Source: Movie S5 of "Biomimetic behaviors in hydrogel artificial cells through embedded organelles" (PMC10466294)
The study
The authors use microfluidics to make cell-sized alginate hydrogel particles (mean diameter about 125 µm) as cell-free artificial cells. They embed modules such as lipid vesicles, magnetic particles or enzymes in the gel as synthetic organelles, and test how these respond to physical and biological triggers.

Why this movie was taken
It is one of the tests of a biological trigger. A hydrogel containing POPC lipid vesicles (about 0.2 µm) and magnetic particles is in buffer to which 100 ng/µL α-hemolysin, a protein whose monomers assemble into pores in lipid bilayers, has been added. The vesicles were loaded with calcein (green) at a self-quenching concentration; the dye fluoresces more strongly when diluted. Magnetic particles look dark in brightfield; they are not labelled in this movie. Single-panel fluorescence timelapse (GFP filter) on an inverted microscope. The printed clock (read as h:min:s) runs from 00:00:00 to 05:00:00 over 61 frames, so about 5 min per frame. Scale bar 20 µm.

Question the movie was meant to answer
Does the calcein signal inside and around the hydrogel change in the presence of α-hemolysin, and if so, when and where?

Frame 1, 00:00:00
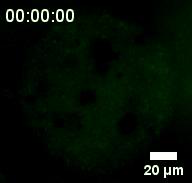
This artificial cell is an alginate bead, about 110 µm across here, whose mesh holds POPC vesicles in place as synthetic organelles. At roughly 0.2 µm the vesicles are probably too large to wander through alginate, whose pores measure about 5 to 200 nm in other work (PMC12355097), whereas α-hemolysin monomers (about 33 kDa) and free calcein should diffuse through. Each intact bilayer keeps calcein crowded enough to quench itself. In other membrane systems, α-hemolysin monomers bind lipid and assemble into heptamers with a channel about 1.4 nm wide at its narrowest, and added α-hemolysin releases calcein from giant vesicles (PMC11427347). The experiment asks whether this protein can enter the gel and open the organelles: escaping dye would dilute and brighten, then could drain into the buffer.

At time zero most vesicles appear to be still sealed. The gel gives only a faint calcein signal spread through the matrix, as expected from quenched dye, although a little free dye could contribute. The buffer away from the flank is black, so no obvious halo of released dye has formed. The blurred glow beyond one flank is already as bright as the gel, so it probably comes from an out-of-focus neighbouring bead. Several signal-free patches, up to about 20 µm wide, are probably clustered magnetic particles that block light. They need not exclude vesicles: in the paper's z-stacks of another bead, bright vesicle signal coincides with many particle clusters.

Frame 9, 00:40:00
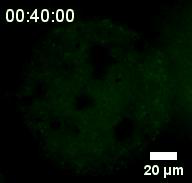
The organelles show at most slight calcein release in the first 40 minutes. The gel's faint glow creeps up by about a fifth, mostly from 00:15 onward, and the neighbouring glow beyond the flank creeps up too. A few early pores could do this, but so could a lamp or focus drift. The open buffer stays below the image's black level, so a thin pool of escaped dye could go unseen. No front moves in from the rim and no halo forms, so most vesicles probably remain sealed.

Diffusion alone probably does not explain the slow start: unhindered α-hemolysin monomers should cross about 55 µm of gel in minutes. Monomers may be slow to assemble on POPC; in other work, membranes rich in sphingomyelin are perforated very effectively (PMC6409578). Vesicles near the surface could instead bind the first monomers and slow their spread inward. In the paper's companion movie, where α-hemolysin acts on vesicles around the gel, an enzyme-generated signal also stays nearly black for about 40 minutes, which leans toward slow assembly, although the enzyme step and a similar black level blur the comparison.

The signal-free patches shift together by about 4 µm, keeping their spacing to within about 1.5 µm as the whole bead drifts. This supports clusters locked in the alginate mesh, with no sign of the gel dissolving.

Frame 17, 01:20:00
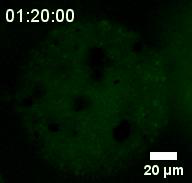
The organelles may be starting to release calcein. After creeping up slowly, the gel's glow climbs faster from about 01:05 and is still rising at 01:20. The rise is weak but sustained, and fits some α-hemolysin pores opening and letting crowded dye dilute and unquench.

The open buffer emerges from black at about 01:10 and then gains nearly as much signal as the gel, as does the glow beyond the flank. Most of the gel's new light may therefore be free dye within, above and below the bead rather than dye in its vesicles. The gain is spread evenly through the bead, core included, with no bright rim moving inward and no halo outside. This cannot tell where vesicles opened, because free calcein crosses the gel within minutes and would blur any front of protein; slow pore assembly throughout the bead and release from outer vesicles or neighbouring beads both remain possible. A lamp or focus change could also raise everything together. The magnetic clusters stay dark and in nearly the same arrangement, so the gel remains intact.

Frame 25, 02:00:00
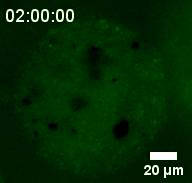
Calcein now appears to be escaping from the organelles, which strengthens the earlier tentative reading. The gel's glow climbs throughout the interval and quickens after about 01:40, as expected if α-hemolysin pores are opening more vesicles. The bead brightens throughout, core included, again with no front moving inward.

The buffer now carries a clear, diffuse signal where it was nearly black, so released dye is collecting outside. It gains almost as much as the gel, as evenly beside the bead as farther away, so most of the new light is probably one shared pool of free dye that crosses the porous boundary and is fed by neighbouring beads as well. A stronger lamp fits less well: it should have enlarged the gel's excess over the buffer, which stays almost constant, and the largest magnetic cluster stays nearly black.

Free calcein should even out across the boundary within minutes, so the gel's steady excess probably comes from dye still inside vesicles, quenched or partly emptied. Because that excess hardly changes, this bead's own share of the release is hard to judge. The clusters keep their spacing, so the release does not require the gel to break down.

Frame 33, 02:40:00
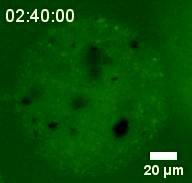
The calcein pool keeps growing, with no sign yet that the organelles are running out. Both gel and buffer brighten from 02:00 to 02:40, faster than before and without a plateau, so many vesicles probably still hold dye, here or in neighbouring beads, and α-hemolysin pores are probably opening in more of them or continuing to drain those already breached. Core, periphery and buffer gain nearly equal amounts, as expected for free dye mixing freely, so this does not show where in the bead vesicles are opening.

The gel's excess over the buffer rises only slightly. Most of the added signal is therefore probably free calcein shared across the porous boundary, with vesicle-held dye supplying the excess. Small bright spots stand out more while staying in place. They lie throughout the bead, though they are easiest to see near the rim; they may be clumps of vesicles, like the micrometre-sized clumps in the paper's z-stack of another bead, or larger vesicles keeping partly unquenched dye.

The largest magnetic cluster stays nearly black, arguing against a uniform added background. Spontaneous leakage cannot be excluded without a protein-free control.

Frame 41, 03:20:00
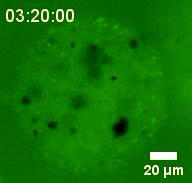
The organelles are still releasing calcein, and the dye is building up across the whole neighbourhood, not just in the bead. Gel and buffer brighten steadily from 02:40 to 03:20 with no plateau, so sealed or partly filled vesicles probably remain, here or in neighbouring beads.

Both regions gain by a similar amount, so the gel's excess over the buffer changes little while its outline fades. Free calcein crossing the porous boundary could account for most of the rise. The steady excess may mean that newly breached, unquenching vesicles roughly replace those that have drained. Some bright spots near the rim now stand out less; a brighter surrounding pool could explain this without their losing dye.

Small magnetic clusters show more clearly as free dye brightens the gel around them, while the blurrier ones lighten, probably from dye fluorescing above or below them. All keep their arrangement, so the alginate still holds its contents while letting calcein pass.

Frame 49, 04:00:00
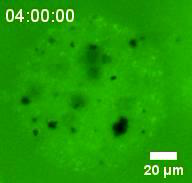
The calcein pool keeps growing, and it is now close to masking the bead. From 03:20 to 04:00 gel and buffer brighten without a plateau, so α-hemolysin pores are probably still draining vesicles here or in neighbouring beads.

The buffer now gains slightly more than the gel, so the gel's excess shrinks by about a seventh. Its edge is almost lost in places. Breached vesicles in this bead may now be emptying faster than new ones unquench, although dye fluorescing above and below the bead also lowers contrast. The bright spots do not all follow: those deeper in the bead keep their excess over the surrounding gel, while those near the rim weaken slightly, so some vesicle clumps probably still hold dye.

One bead's dye would be heavily diluted in open buffer, and the buffer brightens as much far from the bead as beside it, so the pool probably includes dye from many beads. The region beyond one flank has risen in step with the gel and stays slightly brighter; a small dark speck there is perhaps a magnetic particle in a neighbouring bead.

The largest magnetic cluster stays nearly black and the others keep their spacing, so the alginate still holds them while dye passes freely.

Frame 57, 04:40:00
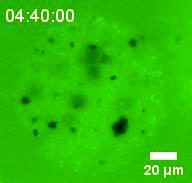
The organelles here or nearby have probably still not run out of calcein after more than three hours of release, but the pool is growing more slowly. Gel and buffer brighten from 04:00 to 04:40 without a plateau, at a pace that falls by about a fifth from its peak; this could mean fewer vesicles left to drain, or some bleaching of the dye. α-Hemolysin may still be assembling pores in sealed vesicles, but dye arriving from beads farther away could also feed the pool: calcein crosses this bead within minutes but needs tens of minutes to hours to spread over millimetres of still buffer. The rise therefore no longer measures this bead's own release.

The gel's excess over the buffer continues to shrink, by about another seventh, because the buffer gains slightly more than the gel. This fits the bead's own vesicles emptying on balance, although glare from the growing pool could contribute. Faint bright spots persist in place through the bead, so some vesicles or vesicle clumps probably still hold dye rather than having emptied completely.

The magnetic clusters keep their positions, and the largest remains the darkest, lightening only slightly. The bead is thus releasing its small cargo while the alginate retains its larger modules.

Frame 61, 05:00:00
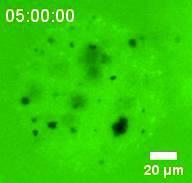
The calcein pool is still growing when the movie ends, so dye release, here or in neighbouring beads, has probably not finished after five hours, but it is slowing. From 04:40 to 05:00 gel and buffer brighten together at about 70% of the peak pace reached around the third to fourth hour, with no plateau yet. The gel stays only slightly brighter, its excess over the buffer now about a third below that at 03:20, so this bead's vesicles have probably emptied in part. The faint spots persist, so some probably still hold partly unquenched dye. Fully sealed vesicles would add little light, so their number remains hidden; lysing everything with detergent would reveal it.

Over the whole movie, the bead brightens only slightly for about an hour, then brightens throughout, and then almost disappears into a fluorescent surround that rises as fast as the gel does. This fits α-hemolysin entering the alginate and slowly assembling pores in the POPC organelles, although without a protein-free control spontaneous leakage remains possible, and neighbouring beads may supply much of the dye. The magnetic clusters keep their arrangement to the end, so release needs no breakdown of the gel.

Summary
This artificial cell is an alginate bead holding calcein-loaded POPC vesicles as synthetic organelles. The mesh should trap the vesicles but pass α-hemolysin monomers and free calcein. When pores assemble in a bilayer, crowded dye leaves, dilutes and brightens.

At 00:00 the gel glows faintly and the open buffer is black, so most vesicles are probably sealed. Over the first hour the gel brightens only slightly. From about 01:05 it brightens faster, core included, and the buffer emerges from black; the rise quickens after about 01:40. By 02:00 calcein is clearly visible in the buffer. Gel and buffer then gain nearly equal amounts until about 03:20, after which the buffer gains slightly more and the gel's excess over it shrinks by about a third. The rise is fastest around 03:00 to 04:00 and slows to about 70% of that pace by 05:00, without a plateau. The free pool probably includes dye from neighbouring beads.

The magnetic clusters drift with the bead but keep their arrangement, and the largest stays the darkest. The gel thus holds its large modules while small cargo escapes.

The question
Yes: with α-hemolysin present, the calcein signal rises inside and around the hydrogel. It creeps up in the gel before about 01:05, is weakly raised at 01:20, clearly raised inside and out by 02:00, and still rising, more slowly, at 05:00. The gain is spread evenly through the bead and the buffer, with no front from the rim and no halo. The frames at 00:00, 01:20, 02:40 and 05:00 show this best.

The movie answers when and where the signal changes clearly, but the cause only partly. It has no protein-free control, so spontaneous leakage remains possible. Freely mixing dye from this and other beads hides which vesicles opened and how much this bead released; the late loss of the gel's excess is the best hint of its own emptying.

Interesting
1. Release starts slowly for about an hour, then accelerates. Diffusion into the bead should take only minutes, so slow pore assembly on POPC is a plausible cause; monomer capture by outer vesicles is another. In the paper's companion movie, where the vesicles surround the gel, an enzyme-generated signal is similarly late, which leans toward assembly. Confidence: high in the slow start, though black buffer could hide early dye; moderate to low in the cause. Test: track labelled α-hemolysin, vary its dose and add cholesterol or sphingomyelin, alongside protein-free beads.

2. Small bright spots throughout the bead persist in place to 05:00. They may be vesicle clumps, like those in the paper's z-stack of another bead, or larger vesicles retaining partly unquenched dye. Confidence: moderate that they persist, low on identity. Test: label the lipid and bleach the spots; trapped dye should recover more slowly than free dye.

3. The buffer brightens as much far from the bead as beside it, and late on gains more than the gel, suggesting that beads share a common dye pool. Such a pool could carry signals between artificial cells. Confidence: moderate, because out-of-focus light also flattens contrast. Test: image a single isolated bead under flow, then beads at different spacings.

